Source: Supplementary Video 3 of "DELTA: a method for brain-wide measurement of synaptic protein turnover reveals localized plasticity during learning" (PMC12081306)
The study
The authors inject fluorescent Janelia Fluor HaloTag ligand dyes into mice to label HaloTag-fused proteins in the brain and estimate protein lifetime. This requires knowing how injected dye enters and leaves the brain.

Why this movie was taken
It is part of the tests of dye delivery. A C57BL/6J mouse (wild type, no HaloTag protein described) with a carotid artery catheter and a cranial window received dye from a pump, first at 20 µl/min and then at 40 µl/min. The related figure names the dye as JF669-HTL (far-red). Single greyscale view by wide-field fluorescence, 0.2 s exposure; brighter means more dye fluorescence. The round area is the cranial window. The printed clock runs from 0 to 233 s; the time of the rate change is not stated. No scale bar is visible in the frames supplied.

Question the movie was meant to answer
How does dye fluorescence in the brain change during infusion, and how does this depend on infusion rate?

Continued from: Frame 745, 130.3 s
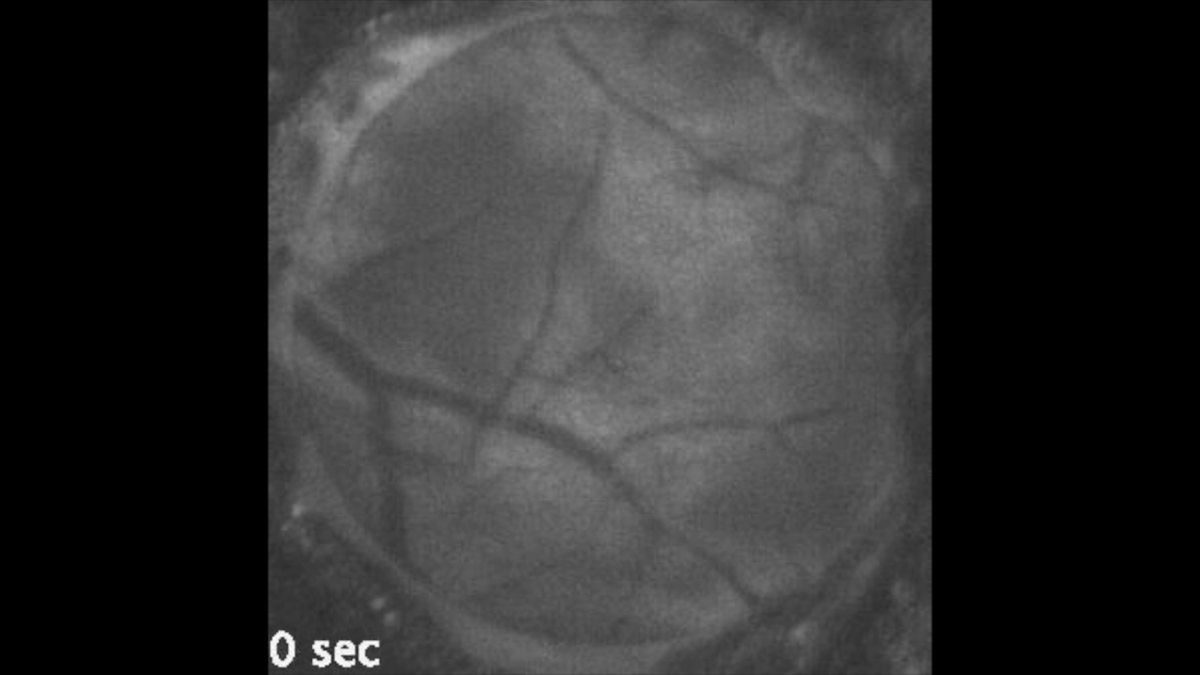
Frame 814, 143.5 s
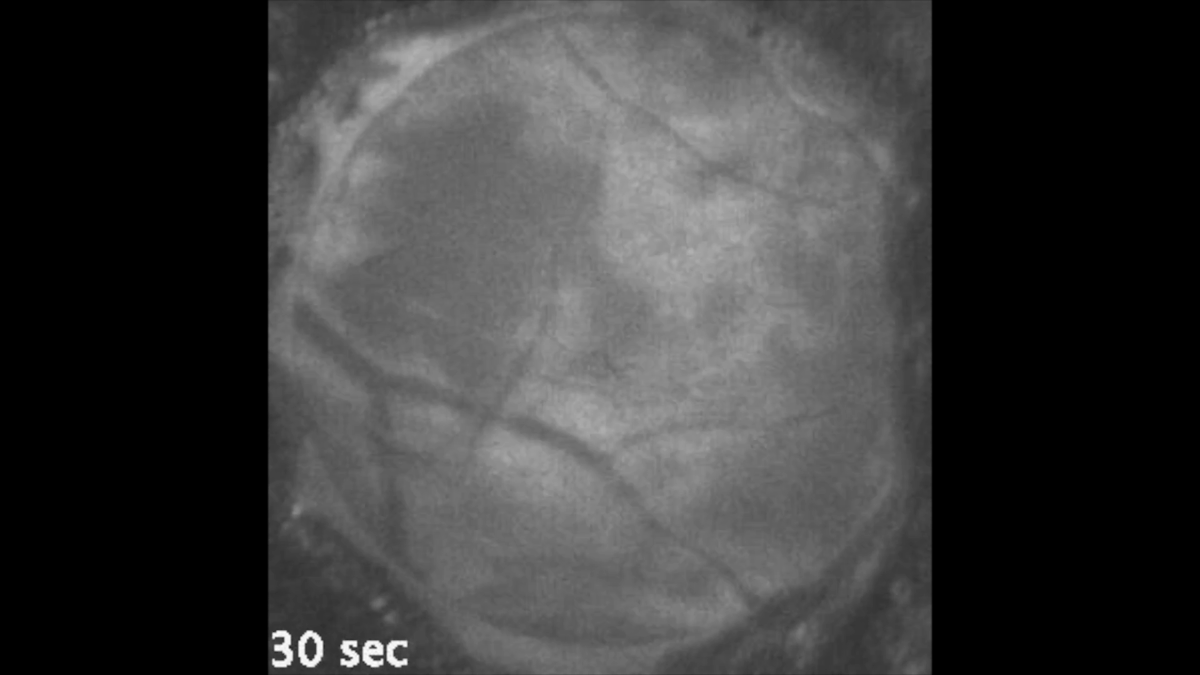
Infused dye is back in the small arteries within about 4 s of the clock restarting. The short segment in the dim territory again outshines its surroundings, and the upper thin vessel, the border vessel, the trunk's side branch and a fine branch all lose contrast in the first few seconds, while the large trunk does not. In other work, injected tracer reaches pial arteries before pial veins (PMC11249390), so the small vessels are probably arteries carrying dye and the trunk probably a vein. All of the cortex brightens quickly in these first seconds, as its blood fills, while bone far outside the window barely changes.

The supplied cortex then loads dye faster than it did at 20 µl/min: over 30 s the central patch gains about as much displayed brightness as it did in the first two minutes of the slower infusion. This supports arterial delivery limiting uptake, though the preloaded start and changed display prevent a fold estimate.

The dim territory also brightens, by about 60% of the central patch's gain, but contrast across the border grows. Faster flow has therefore raised dye in both territories without moving the line between them. Recirculating dye, some direct supply or light scattered from neighbours could all feed the dim side.

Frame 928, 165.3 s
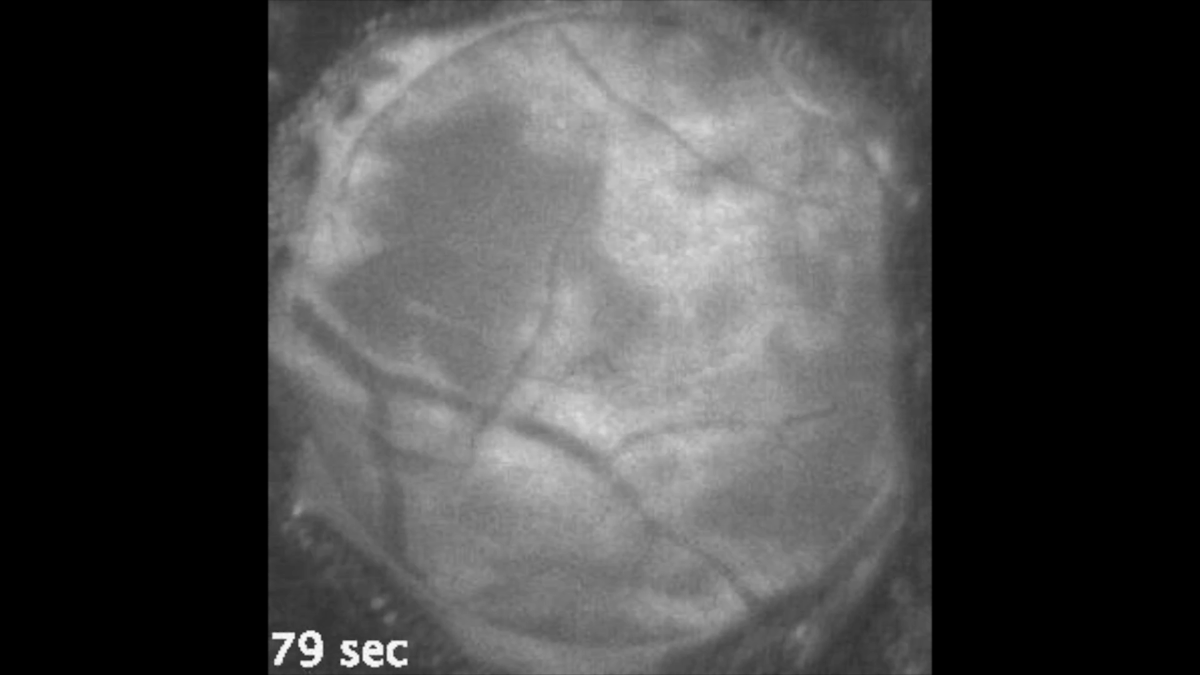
The cortex keeps loading dye at a steady pace after its rapid first seconds, with no plateau by 79 s on the printed clock. On the displayed scale the central patch and the tissue flanking the large trunk now rise roughly three times as fast as during the slower infusion. This further supports delivery limiting uptake, though two rates and a changed display cannot establish proportionality.

The extra dye deepens the existing mosaic. The broad dim territory also rises roughly three times as fast as before and keeps gaining about half as much as the central patch, so the two territories probably hold the same shares of the infused dye at both rates. The border stays put, even as patches along the outer edge strengthen. Duller islands also persist below the central patch, so faster flow has not obviously shifted the watershed or improved mixing.

The branch bordering the dim territory looks darker again, but its own brightness has risen; the tissue beside it has simply gained more. That fits an artery whose blood reached a nearly steady dye level early while tissue kept accumulating. The large trunk stays darkest of all, which fits a vein whose blood carries less dye, although haemoglobin could hide some.

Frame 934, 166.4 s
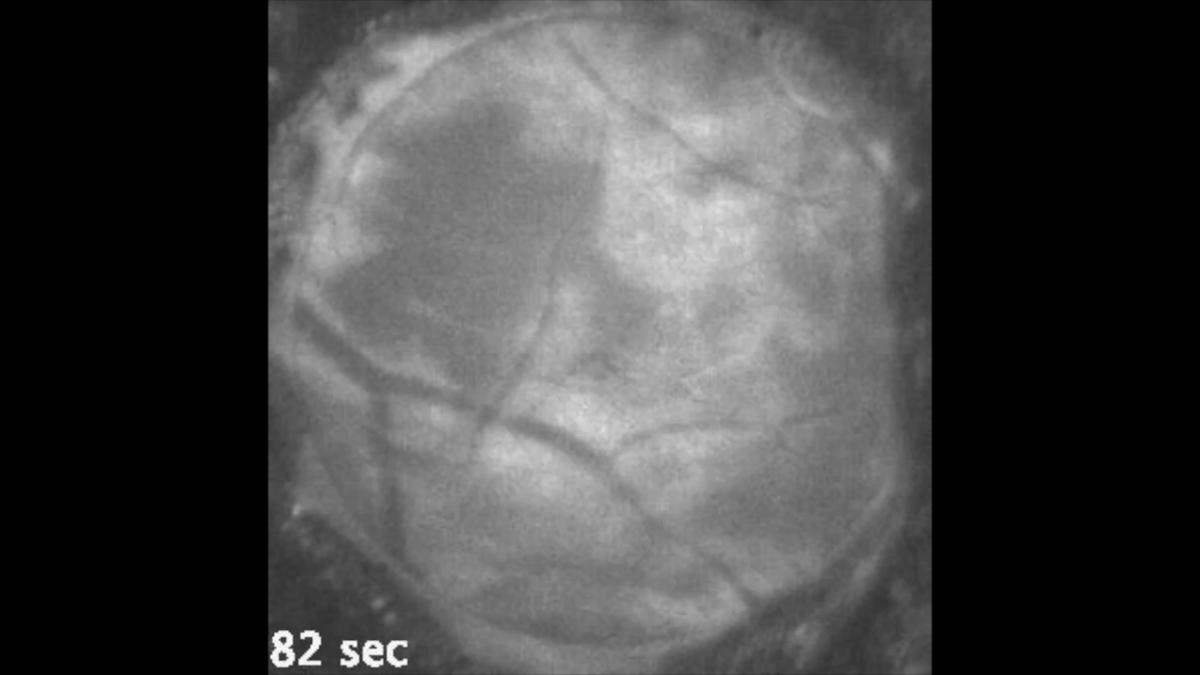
The cortex gains only a trace of dye over these three seconds of the faster infusion (79 to 82 s on the printed clock). The central patch and the tissue flanking the large trunk brighten very slightly, by about the amount the preceding pace predicts, and the broad dim territory by about half as much, so slow loading simply continues. The duller islands below the central patch stay dim, and the border between territories does not move.

Blood probably crosses the capillary bed more than once in this time, so the steady mosaic argues against large, brief swings in dye delivery, unless a slower pool in endothelium or parenchyma hides them. A fixed edge need not mean that dye stays where it enters: continuous delivery to the same capillaries could hold an edge in place even while dye diffuses locally.

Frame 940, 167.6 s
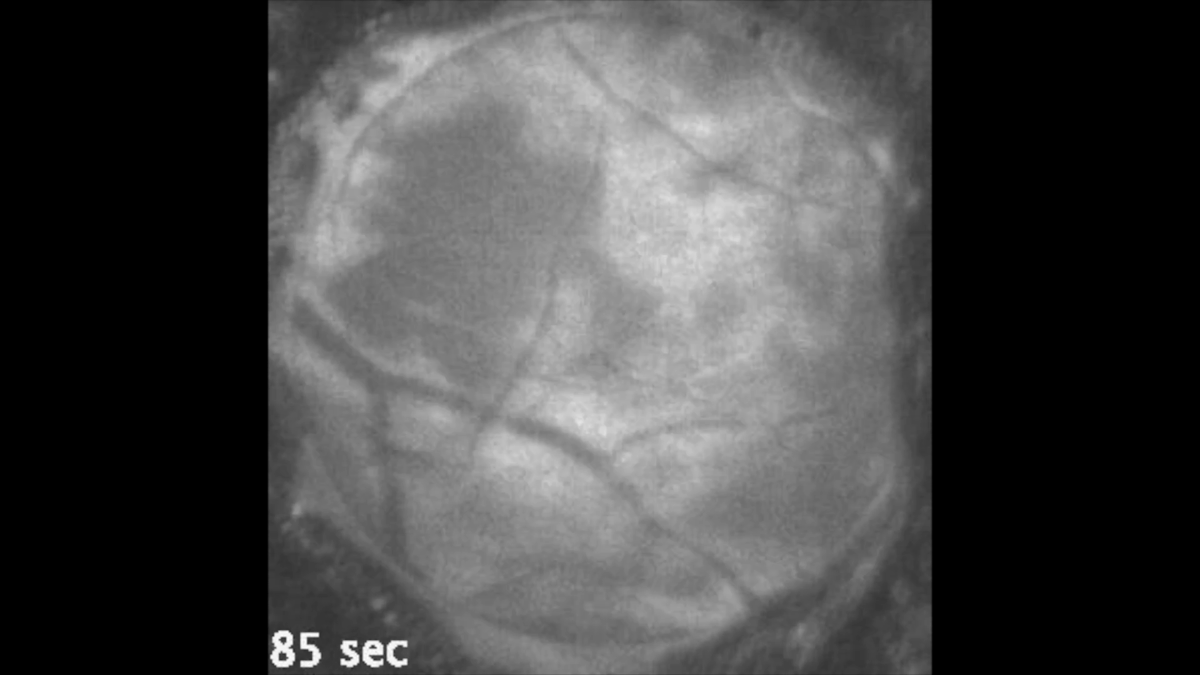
The cortex keeps its slow dye gain over these three seconds (82 to 85 s on the printed clock), apart from a flash at 83 s that brightens both supplied and dim territories and is almost gone by 85 s. Dye could not enter and leave tissue that fast, so the flash is probably a flicker in illumination or exposure. After it, the central patch and the tissue flanking the large trunk are only marginally brighter, and the broad territory stays dimmer. A fine branch off the trunk breaks up and partly returns, which fits imaging noise better than interrupted flow.

The stable mosaic does refine one point. The border follows the thin vessel only in part: duller tissue also lies on its central side, and brighter tissue straddles the large trunk. Neither vessel therefore acts as a barrier to dye. The thin vessel appears to cross the trunk and run on beyond it rather than simply end there, and it lost contrast as this infusion began, so it is probably an artery passing the vein-like trunk. Even so, the border need not follow one surface artery, because the territories of its penetrating branches are not resolved here.

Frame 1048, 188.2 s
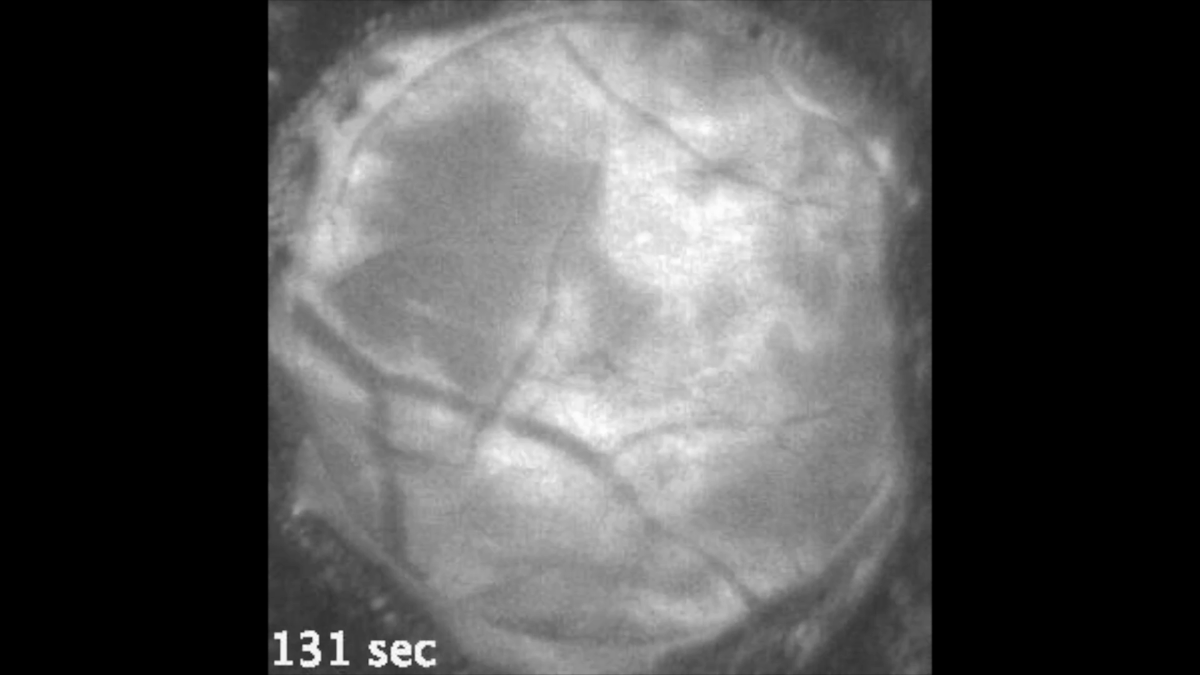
The cortex is still taking up dye, so entry continues to exceed washout well into the faster infusion. From 85 to 131 s the central patch and the tissue flanking the large trunk brighten gradually, without a sudden step. The central patch is nearing the display's upper limit, which could soon mask further loading or make it look like a plateau.

The slower regions also gain dye. The islands below the central patch brighten but stay distinct, and the broad dim territory gains about half as much as the central patch, including well away from its border. That favours recirculating dye or weaker direct supply over scatter from immediate neighbours alone, though wide-field glow can spread further. The border itself stays put, so uptake is increasing within existing supply domains rather than advancing across them.

The short bright segment in the dim territory is clearer still and continues as a line toward the trunk. Because it was a dark vessel before any dye and filled within seconds of this infusion starting, it is probably a small artery carrying dye, perhaps with some held along its wall. The pial trunks remain dark.

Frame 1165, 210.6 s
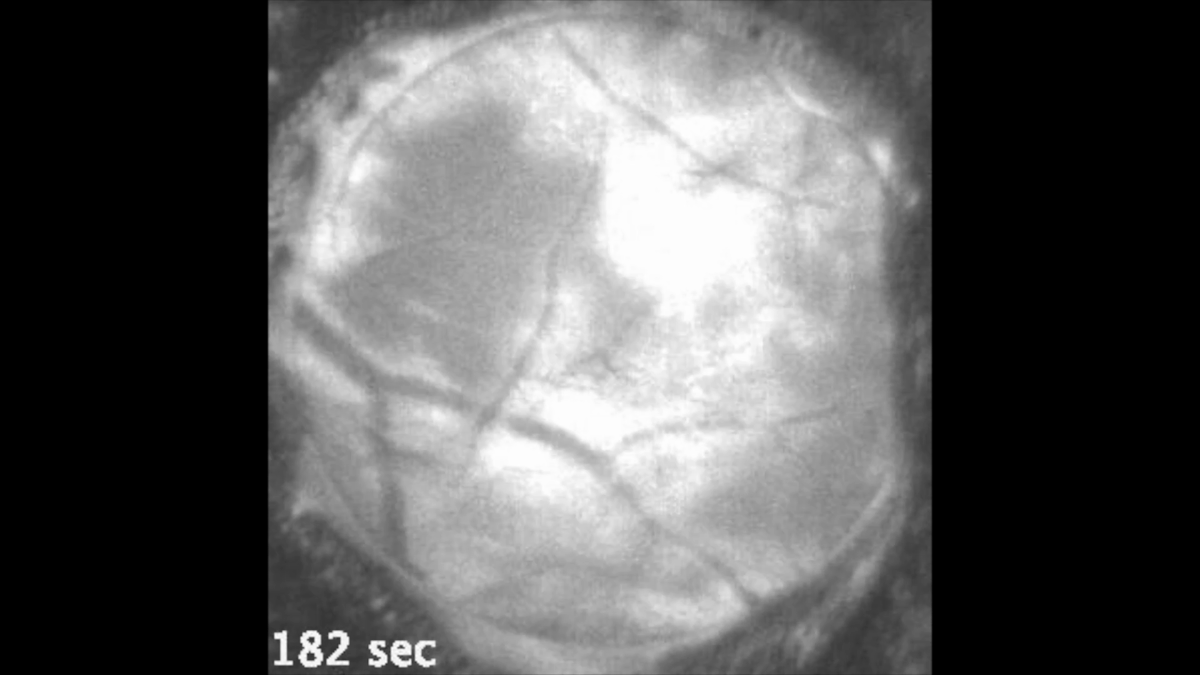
The cortex keeps taking up dye at 40 µl/min, with no sign that entry and washout have balanced by 182 s. About half of the central patch has reached the display's upper limit by 165 s and most of it by 182 s, so its flat white interior no longer reports dye level. Its margins, the islands below it and the tissue flanking the large trunk still brighten gradually, so loading continues where it can be read. The white area's apparent growth probably reflects margins crossing that limit rather than dye spreading outward.

The broad dim territory, which is far from the limit, gains dye at the same pace as earlier in this infusion, and its border holds. Three minutes of faster infusion have therefore neither erased nor visibly blurred the difference in supply. Recirculation, weaker direct supply or scattered glow could sustain its rise.

A small dark branching vessel between the islands stays visible as the surrounding tissue brightens; its type is unclear. Like the dark pial trunks, it suggests that most signal lies in the capillary bed or parenchyma, although haemoglobin could mask dye in its blood.

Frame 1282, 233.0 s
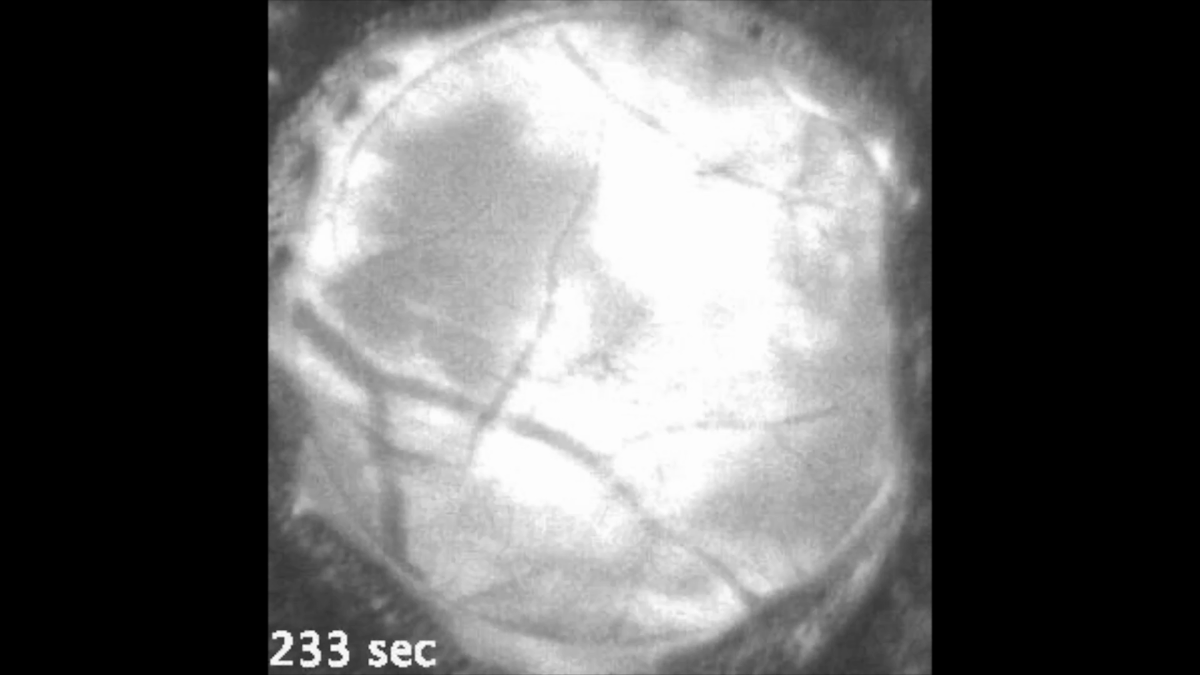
The cortex is still accumulating dye as the recording ends, so entry outpaces washout wherever the signal remains readable. From 182 to 233 s the tissue between the central patch and the trunk brightens steadily until the two regions merge at the display's upper limit. This merger mostly shows intervening tissue catching up in place, since a dull island beside the thin vessel persists within it.

The broad dim territory is still climbing at an undiminished pace and its border holds. Being unsaturated, it gives the clearest late evidence against a plateau, and its pace is roughly three times that of the slower infusion on the displayed scale, as in the central patch before saturation. Faster infusion therefore raised uptake in both territories by a similar factor. If the pump ran throughout each segment with the same dye solution, this one delivered about 155 µl against 89 µl before. A stronger final signal is expected from dose and preloading alone; the steeper rise is the better evidence for delivery-limited uptake.

The trunk's side branch fades because the tissue around it has reached the display limit while the branch keeps brightening; the trunk stays dark. Without a washout period, retention beyond the endothelium remains probable, not shown.

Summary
The carotid catheter feeds dye into arterial blood, which carries it to cortical capillaries, where a small dye can cross or lodge in the blood-brain barrier endothelium. The slower infusion began from a nearly uniform baseline. The cortex brightened slightly everywhere within the first 10 to 20 s, then loaded regionally at a nearly constant pace to 266 s. The central patch and the tissue flanking the large trunk gained about twice as much as a broad territory beside the thin vessel.

After the title, the clock restarted with that tissue pattern still present, although the small arteries had lost their excess signal and the whole display was darker. Within about 4 s of the faster infusion dye was back in these vessels. All cortex then climbed more steeply, and the central patch reached the display's limit between about 145 and 182 s. The dim territory kept rising to 233 s, its border held, and the pial trunks remained dark. No plateau was seen before saturation.

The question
The movie answers this partly. Cortical dye fluorescence rises gradually and unevenly during infusion at both rates. At the faster rate it rises roughly three times as steeply on the displayed scale, in the central patch before saturation and in the dim territory alike, after a quicker start. This supports delivery limiting uptake. The similar factor in both territories suggests that each kept its share of the infused dye.

Threefold should not be read as a true fold change. Display or illumination differs between segments, and brightness compared directly across them is misleading. Preload, saturation, fixed order and a single animal also limit the comparison. The final brightness reflects a probably larger dose too, about 155 against 89 µl if the pump ran throughout. No washout is recorded, and dye in capillaries cannot be separated from dye in tissue.

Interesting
First, dye delivery forms a sharp, persistent mosaic whose proportions hardly change with rate. The dim territory may receive blood with less dye from another artery, or the catheter stream may mix poorly. I am confident in the pattern, but not its cause. Laser speckle imaging with an intravascular tracer, then opposite-carotid or intravenous infusion, would separate poor perfusion, alternative supply and streaming.

Second, the tissue pattern outlasted the arterial signal between segments. The infusion was probably interrupted, so the endothelium or parenchyma seems to hold dye without a described HaloTag protein, through slow washout or nonspecific binding. I am fairly confident of retention, but not of where it occurs. Imaging after pump shutdown, then two-photon imaging with a vascular marker, would test and locate it.

Third, the vessels divide into two kinds. Small pial vessels lose contrast or turn bright within seconds of infusion, as arteries should, since tracer reaches pial arteries before veins (PMC11249390). The large trunks do not, and the thin border vessel appears to cross one rather than simply end at it. The trunks are probably veins carrying less dye, though haemoglobin absorption could hide some. Confirming flow direction and measuring dye in arterial and venous plasma would show how much the brain extracts.

